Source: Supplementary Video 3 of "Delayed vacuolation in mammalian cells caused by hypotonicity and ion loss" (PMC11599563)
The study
The authors keep cultured mammalian cells for hours in diluted (hypotonic) medium or in buffers with altered ion content, and examine by light microscopy whether, when and how watery vacuoles form inside them. In phase contrast, watery vacuoles are expected to look like bright inclusions on a darker background.

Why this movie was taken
It is the undiluted-medium (normotonic) control for the knockout line. The cells are human immortalized C28/I2 chondrocytes in which LRRC8A, an essential subunit of the volume-regulated anion channel (VRAC), was deleted by CRISPR/Cas9. Companion movies show unmodified cells and the same knockout in diluted medium. Single panel, transmitted-light phase contrast, greyscale, no fluorescent marker. Images were taken every 3 min at 37 °C; the printed clock runs from 0 to 1356 min, with zero being 20 min after the start of the control condition. Filming was interrupted for manual refocusing at about 131-137 and 262-271 min. Scale bar 100 µm.

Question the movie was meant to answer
How do cells without LRRC8A look and behave over about a day in normal medium, in their movement, edges, size, division and internal inclusions?

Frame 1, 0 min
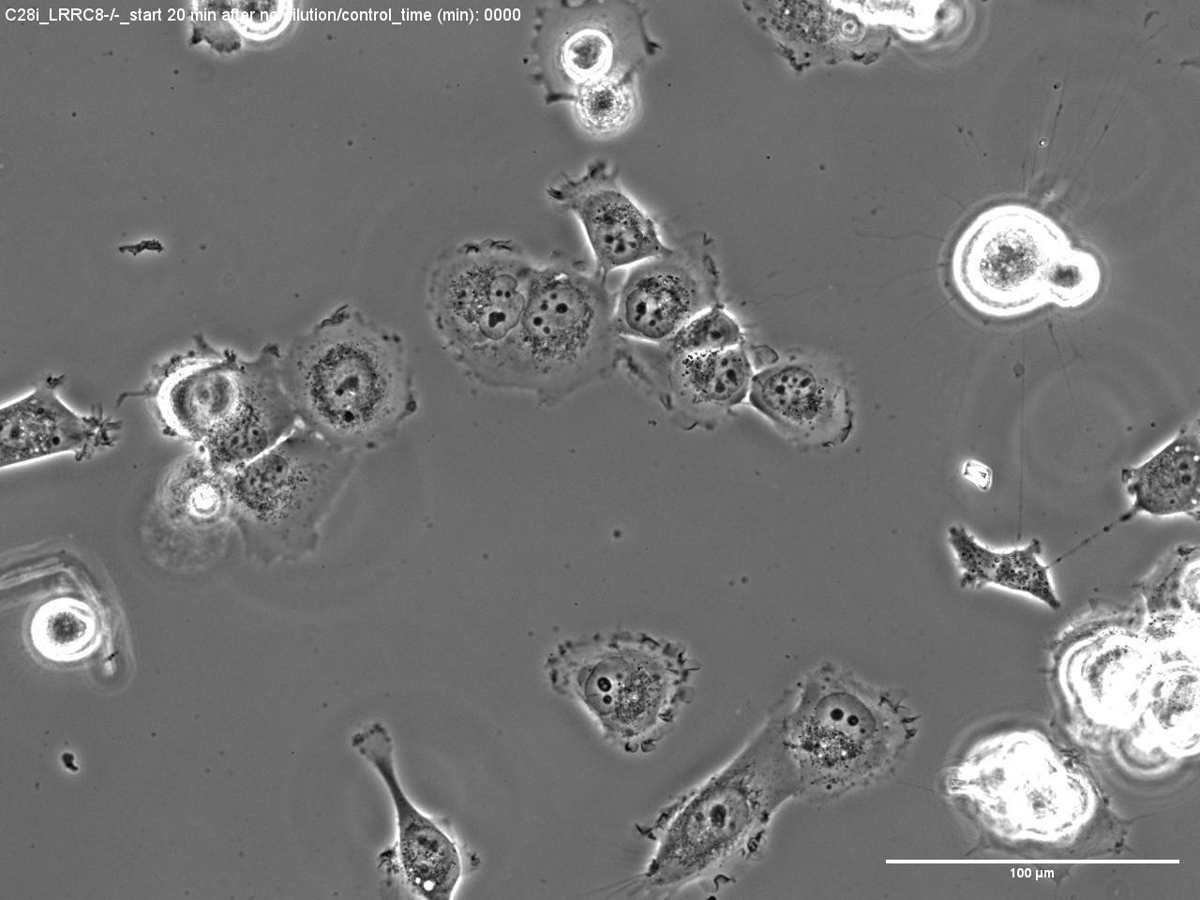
These C28/I2 chondrocytes are adherent, motile cells that should hold their volume steady, because in normal medium water has little net drive to enter. When mammalian cells swell, LRRC8-containing VRACs normally open and let chloride and organic osmolytes out, and water follows. Without LRRC8A that release route is essentially lost, although pumps, cotransporters and other channels remain. This control asks whether the loss alone alters movement, division or internal water compartments when no swelling is imposed.

At the start most of the cells are attached and well spread, some alone and some in small clusters. Their flat lamellae end in dark, folded ruffles, suggesting active actin-driven edges. Nuclei show dense nucleoli, with granules, probably lysosomes, mitochondria and lipid droplets, packed beside them. The spread cells hold only small bright inclusions and no obvious large watery vacuoles, so there is no sign of gross vacuolation at baseline.

Other cells are rounded and refractile, singly or in clumps; they could be mitotic, poorly attached or dying, and one frame cannot decide. One with a smaller attached lobe is ringed by fine fibres, probably retraction fibres left as it rounded up. A beaded tether joins a small, angular cell with no clear nucleus, possibly a fragment, to its neighbour.

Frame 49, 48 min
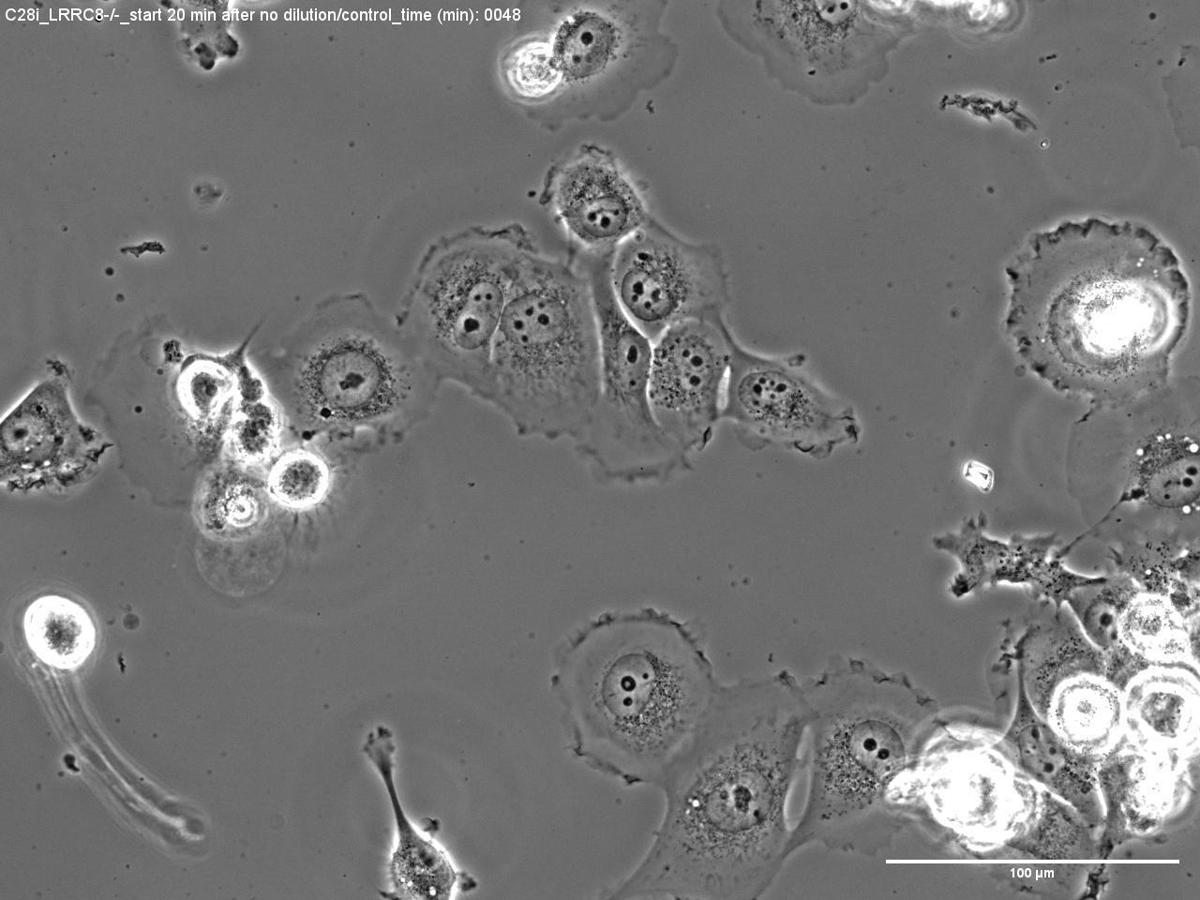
The knockout cells are remodelling their actin edges, spreading and apparently drinking medium. The tethered cell spreads a broad thin lamella, and bright specks appear just behind its ruffles at 9-15 min, then sit beside the nucleus by 18-21 min as droplets of about 2-3 µm that persist. That order fits macropinocytosis, in which closing ruffles trap fluid (known from other cells, PMC4179697). Droplets on the far side of the nucleus were there from the start, so lipid remains possible for those. No large watery vacuoles are evident in spread cells.

The lower central cell widens its lamella and meets its neighbour, while cells creep out from the clump on the right. The angular body keeps ruffling, so it is active even though it shows no clear nucleus.

The large rounded cell with a small lobe evens out into a dumbbell by 24 min, loses its waist by 32 min, then spreads with a ruffled rim. This could be a regressing cleavage furrow, or two cells adhering to each other; the bright centre hides the nuclei and no earlier furrowing was filmed. One example cannot be blamed on LRRC8A loss.

In the left cluster a spread cell retracts and rounds up, leaving fine fibres, probably to enter mitosis.

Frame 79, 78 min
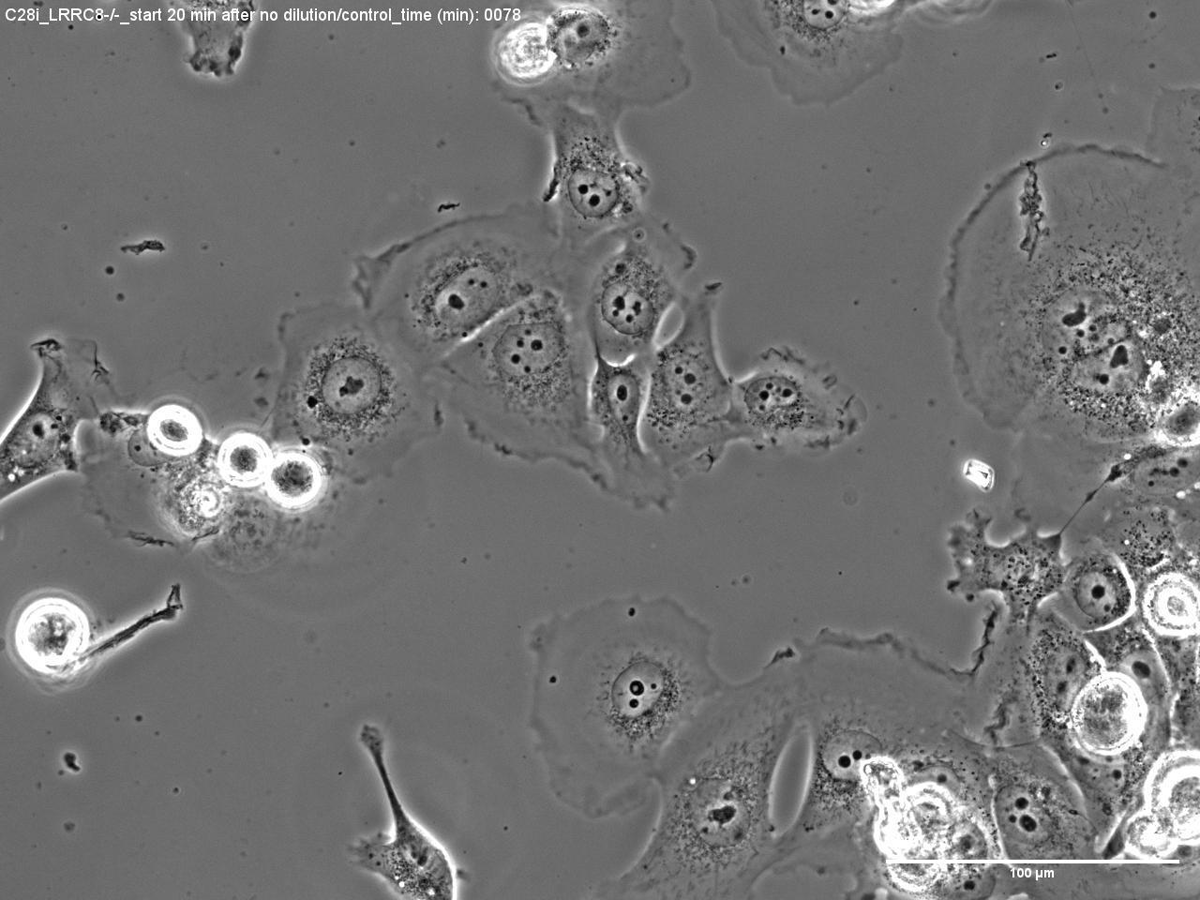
The large cell on the right is finishing its flattening, probably as actin pushes its rim outward while new adhesions form. By 78 min its lamella is far wider, from about 60 to almost 100 µm across. Its bright dome slides to the lower edge, and from about 60 min uncovers what appear to be two neighbouring nuclei. A binucleate cell fits failed cytokinesis, but the large, well-formed nucleoli suggest these nuclei had not just left mitosis, so fusion or an older division is at least as likely. The dome itself shrinks to a refractile sphere at the lower edge by 60 min, probably a separate rounded cell, so the earlier two lobes may have been two cells.

Elsewhere, lamellae are closing gaps: the lower cell's ruffled front reaches the right clump, and the top cell of the central group extends to its upper neighbour. In the left cluster another cell finishes rounding by about 66 min, but no cleavage follows yet. The isolated rounded cell's long tail, which had already swept sideways by 48 min, narrows to a dark strand and swings further by 68 min, so its tip is not anchored.

No large watery vacuoles appear in spread cells; the smooth lens between the lower cells is an intercellular gap.

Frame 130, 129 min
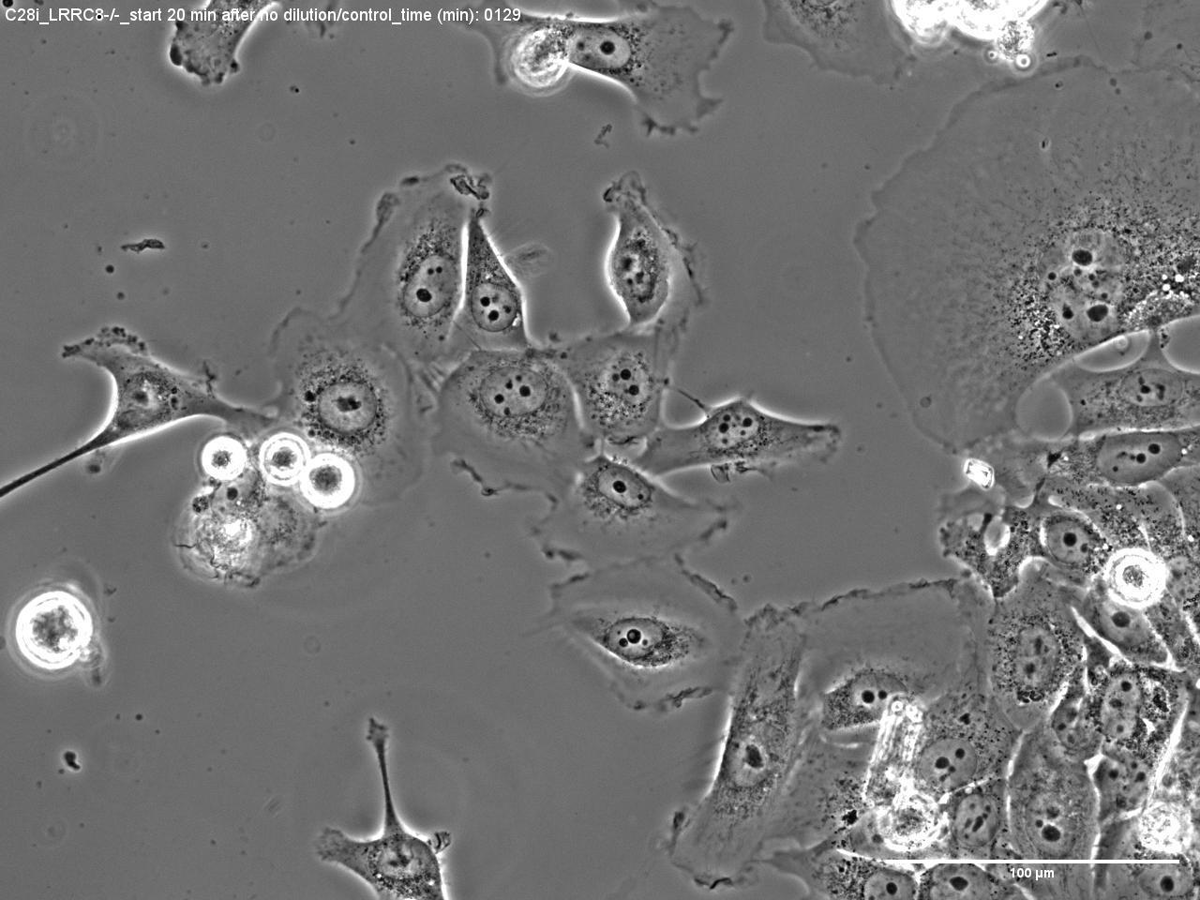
The knockout cells are trading neighbours, as expected of motile cells with weak junctions. The top cell of the central group, whose contact with its upper neighbour looked like gap closure at 78 min, lets go by 104 min, contracts and wedges down beside another cell, while the group opens behind it. The narrow cell below fans out toward the lower cell.

The large, probably binucleate cell keeps spreading, its free edge advancing about 30 µm (roughly 0.6 µm/min). The refractile lump at its lower edge apparently elongates into a spindle with its own nucleus by 102 min, which supports a separate cell. From about 111 min a clear oval gap opens along the large cell's lower margin and slowly widens. In the right cluster another rounded cell flattens from about 104 min, so it was viable. The isolated rounded cell reels in its unanchored tail to a stub. The left rounded trio still shows no cleavage, which makes ordinary mitosis less likely for the cells rounded since 48-66 min.

The bright oval in the angular body is probably a gap enclosed by its processes, since it begins as an edge notch. The lens between the lower cells closes, confirming an intercellular gap. No clear watery vacuoles appear.

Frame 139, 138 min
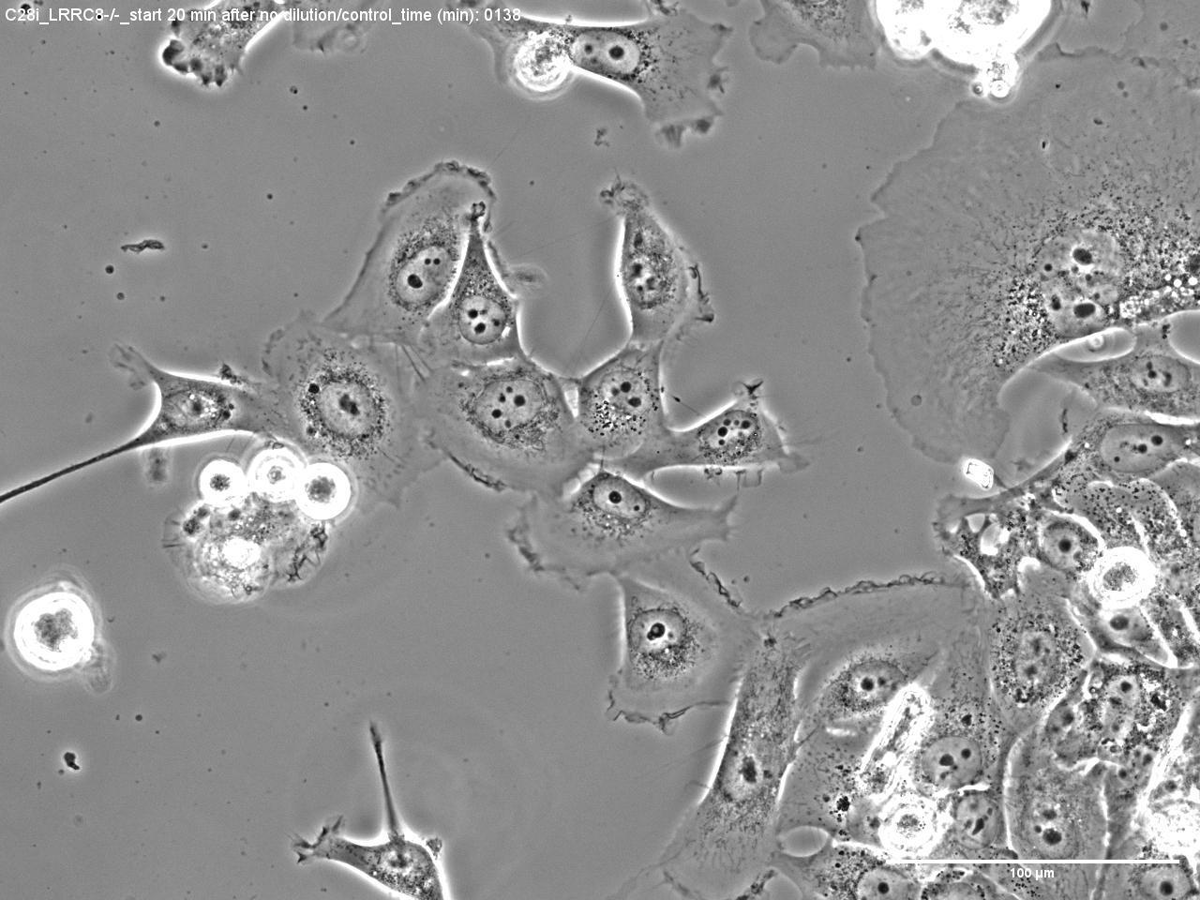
Over these 9 minutes the knockout cells mainly redistribute their protrusions. The cell between the central group and the lower pair withdraws its left lamella by roughly 20 µm, leaving a smooth, inward-curved edge, while ruffles persist along its lower margin and its nucleus shifts to the right. Such quick withdrawal, about 2 µm/min, probably reflects adhesions letting go under actomyosin tension. Its upper neighbour pushes a ruffled lamella about 10 µm leftward, and the narrow cell at the group's right pulls in its tip while raising a new process. The large, probably binucleate cell barely advances at its free edge, while the oval gap along its lower flank widens to a smooth crescent, so that flank is starting to withdraw.

The rounded trio still shows no cleavage; the attached cell beneath it keeps ruffling.

Small bright inclusions beside the nucleus of the left bipolar cell stand out more, but refocusing fell within this interval, so they are not evidence of new vacuoles. In the angular body the bright opening now looks divided by strands, fitting a gap between processes. No large watery vacuoles are evident.

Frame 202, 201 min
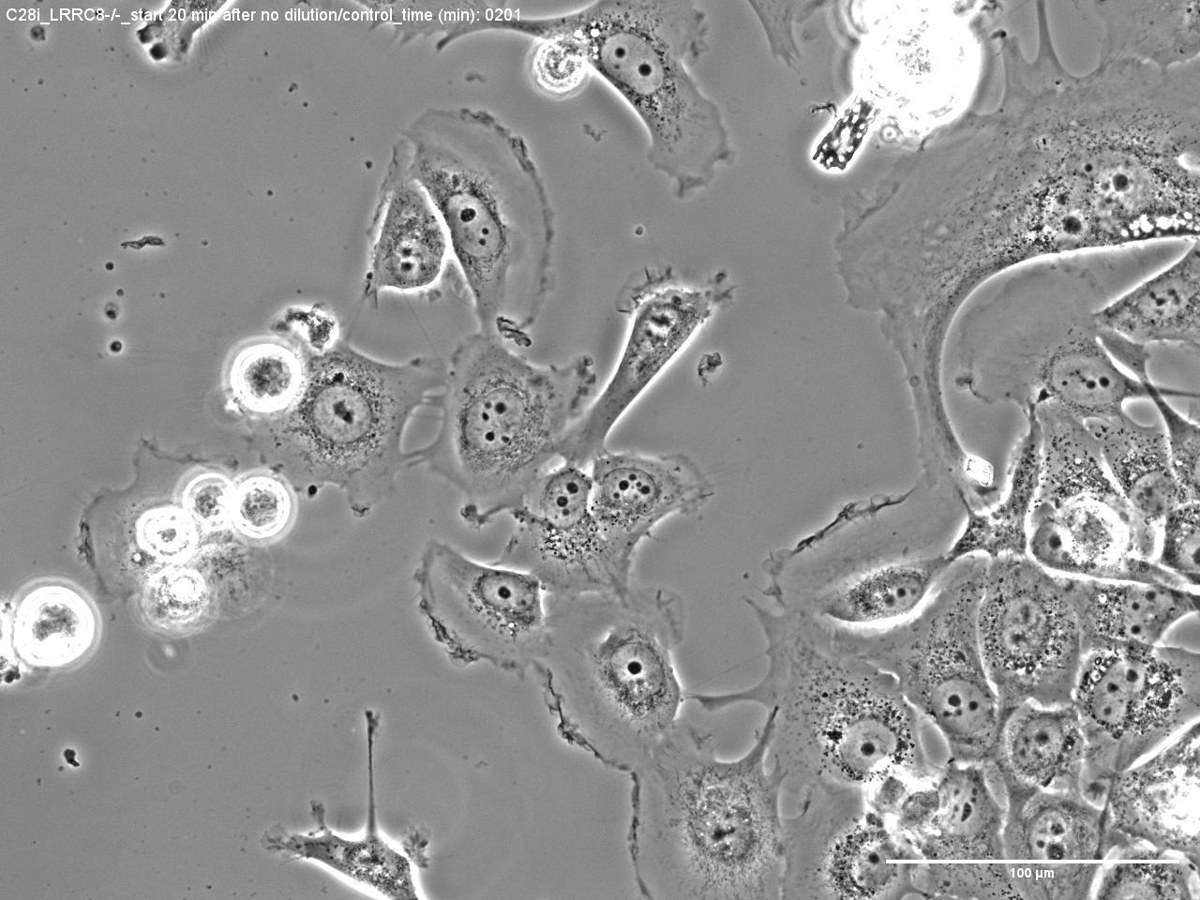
The knockout cells are now migrating as well as exchanging edges. In the central group, a smaller cell slides past its upper neighbour from right to left, while that neighbour fans a broad ruffled lamella to the right. The cell at the group's base moves about 45 µm down-left behind a ruffled front (roughly 0.7 µm/min), so LRRC8A is not essential for crawling.

The large, probably binucleate cell keeps withdrawing its lower flank, opening the crescent by 150 min into a smooth arc that still ends at an anchored strand. This probably reflects contractile tension between the remaining adhesions; a neighbour spreads into the vacated space.

The left bipolar cell keeps its long tail through 190 min, then is a refractile sphere by 201 min. Mitotic entry is plausible, but detachment is not excluded. The attached cell beneath the rounded trio spreads leftward; the trio still shows no cleavage.

The angular body's openings vanish as it narrows, supporting the gap reading. New clear ovals lie between cells, and no large watery vacuoles appear.

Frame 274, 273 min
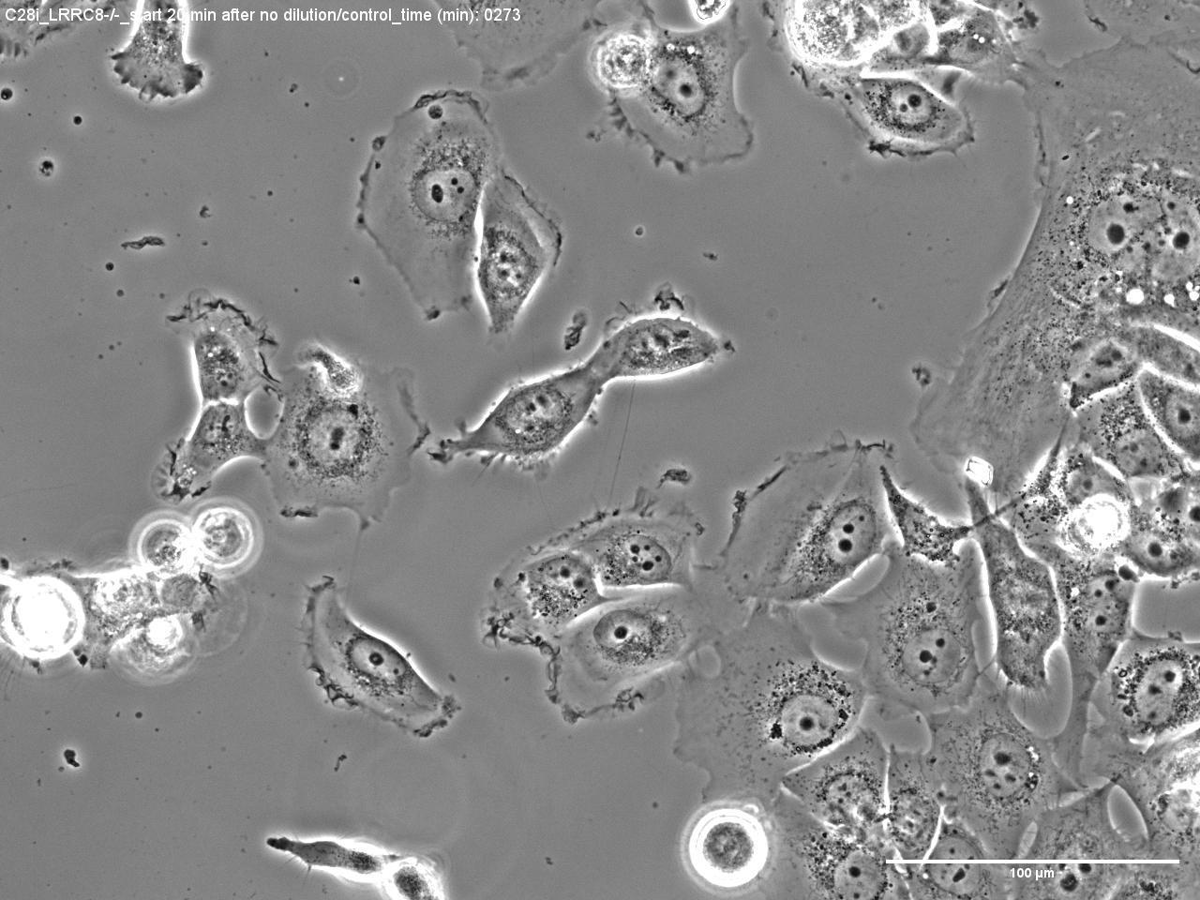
The knockout cells complete at least one division in this interval, showing that LRRC8A is not strictly required for it. The large sphere touching the left spread cell is still single at 213 min and is two smaller spheres by 225. From 237 min the daughters flatten, pushing ruffles away from each other while staying in contact, so both soon rebuild adhesions and active edges.

A cell at the bottom edge rounds up by 249 min, is a single sphere at 261 and has two bodies joined by a narrow neck at 273, probably another division. The lower central cell pulls in over fine fibres at 255 and is round by 273 min, probably entering mitosis. The rounded trio's remaining spheres still do not cleave.

The central group breaks up: its middle cell is drawn onto thin tethers by 249 min, then lets go and joins another cell end to end.

The large cell withdraws its upper left flank by about 60 µm; its side-by-side nuclei support the binucleate reading. A row of about ten bright droplets, the largest about 5 µm, lies along its nuclei at 213 min, and a few of 3-5.5 µm remain at 273. They could be macropinosomes, lipid or small vacuoles. Large watery vacuoles are not evident in the other cells.

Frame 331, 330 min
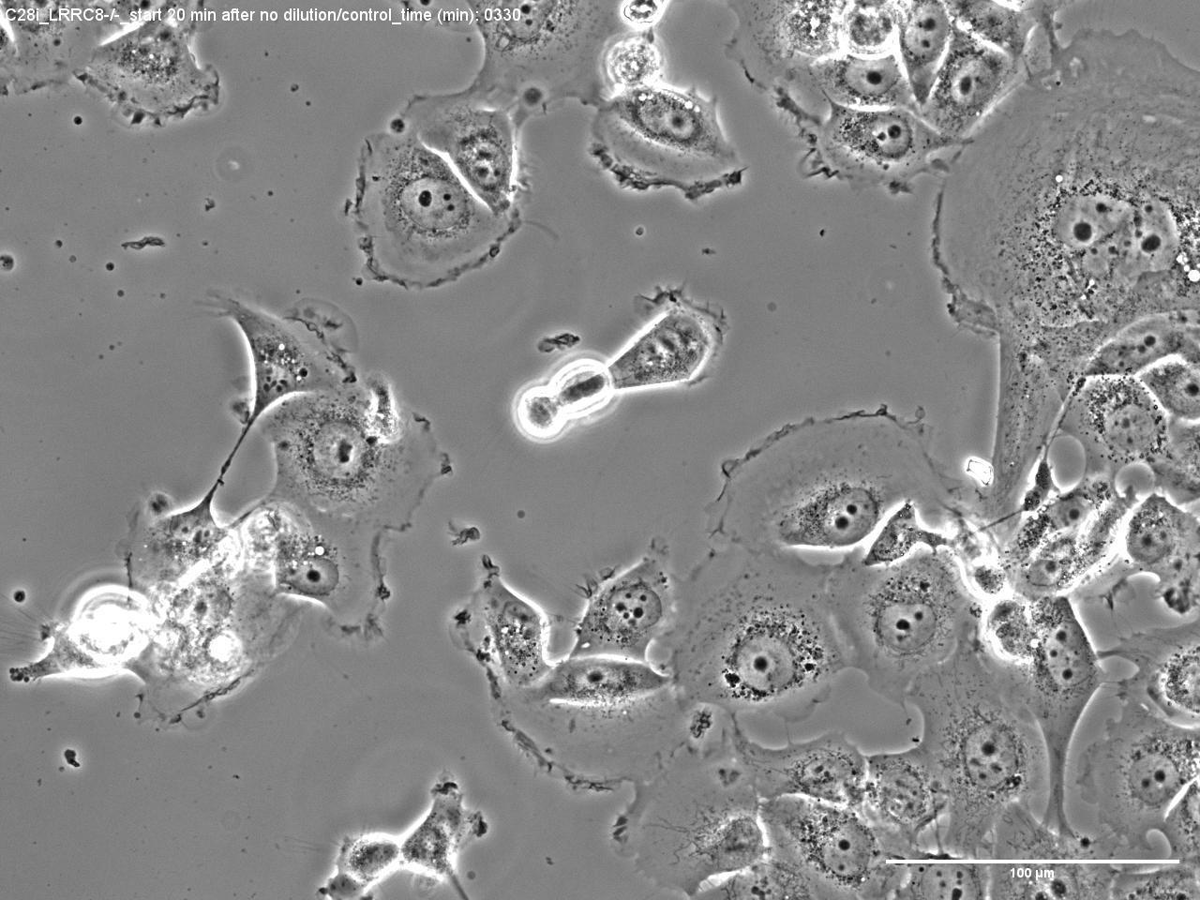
The knockout cells complete two more clear divisions and start a third, so LRRC8A is dispensable here for mitotic rounding, cleavage and respreading; in other cell lines too, its knockout leaves proliferation unchanged (PMC6600467). The lower central sphere splits by 292 min, confirming its mitosis, and its daughters are flattening by 330. An elongated cell in the right group rounds by 282 min and is two by 320. The left partner of the end-to-end pair is a sphere by 302 min and furrowed at 330, with a dark bar in one lobe, probably condensed chromatin. The bottom-edge pair ruffles as two cells by 282, which strengthens its division reading.

The earlier daughters crawl apart until only a strand about 35-40 µm long joins them, possibly an unsevered intercytoplasmic bridge or just a stretched adhesion. The left migrating cell contracts at 302 min but respreads by 311 without dividing, having joined the clump, so its brief rounding was part of crawling.

The large binucleate cell reverses polarity, advancing its upper left flank about 35 µm while withdrawing below. Its brightest droplets shrink from about 5.5 µm at 273 min to under 3 µm by 297, and a droplet of about 4 µm shows at 330, so they come and go rather than grow steadily.

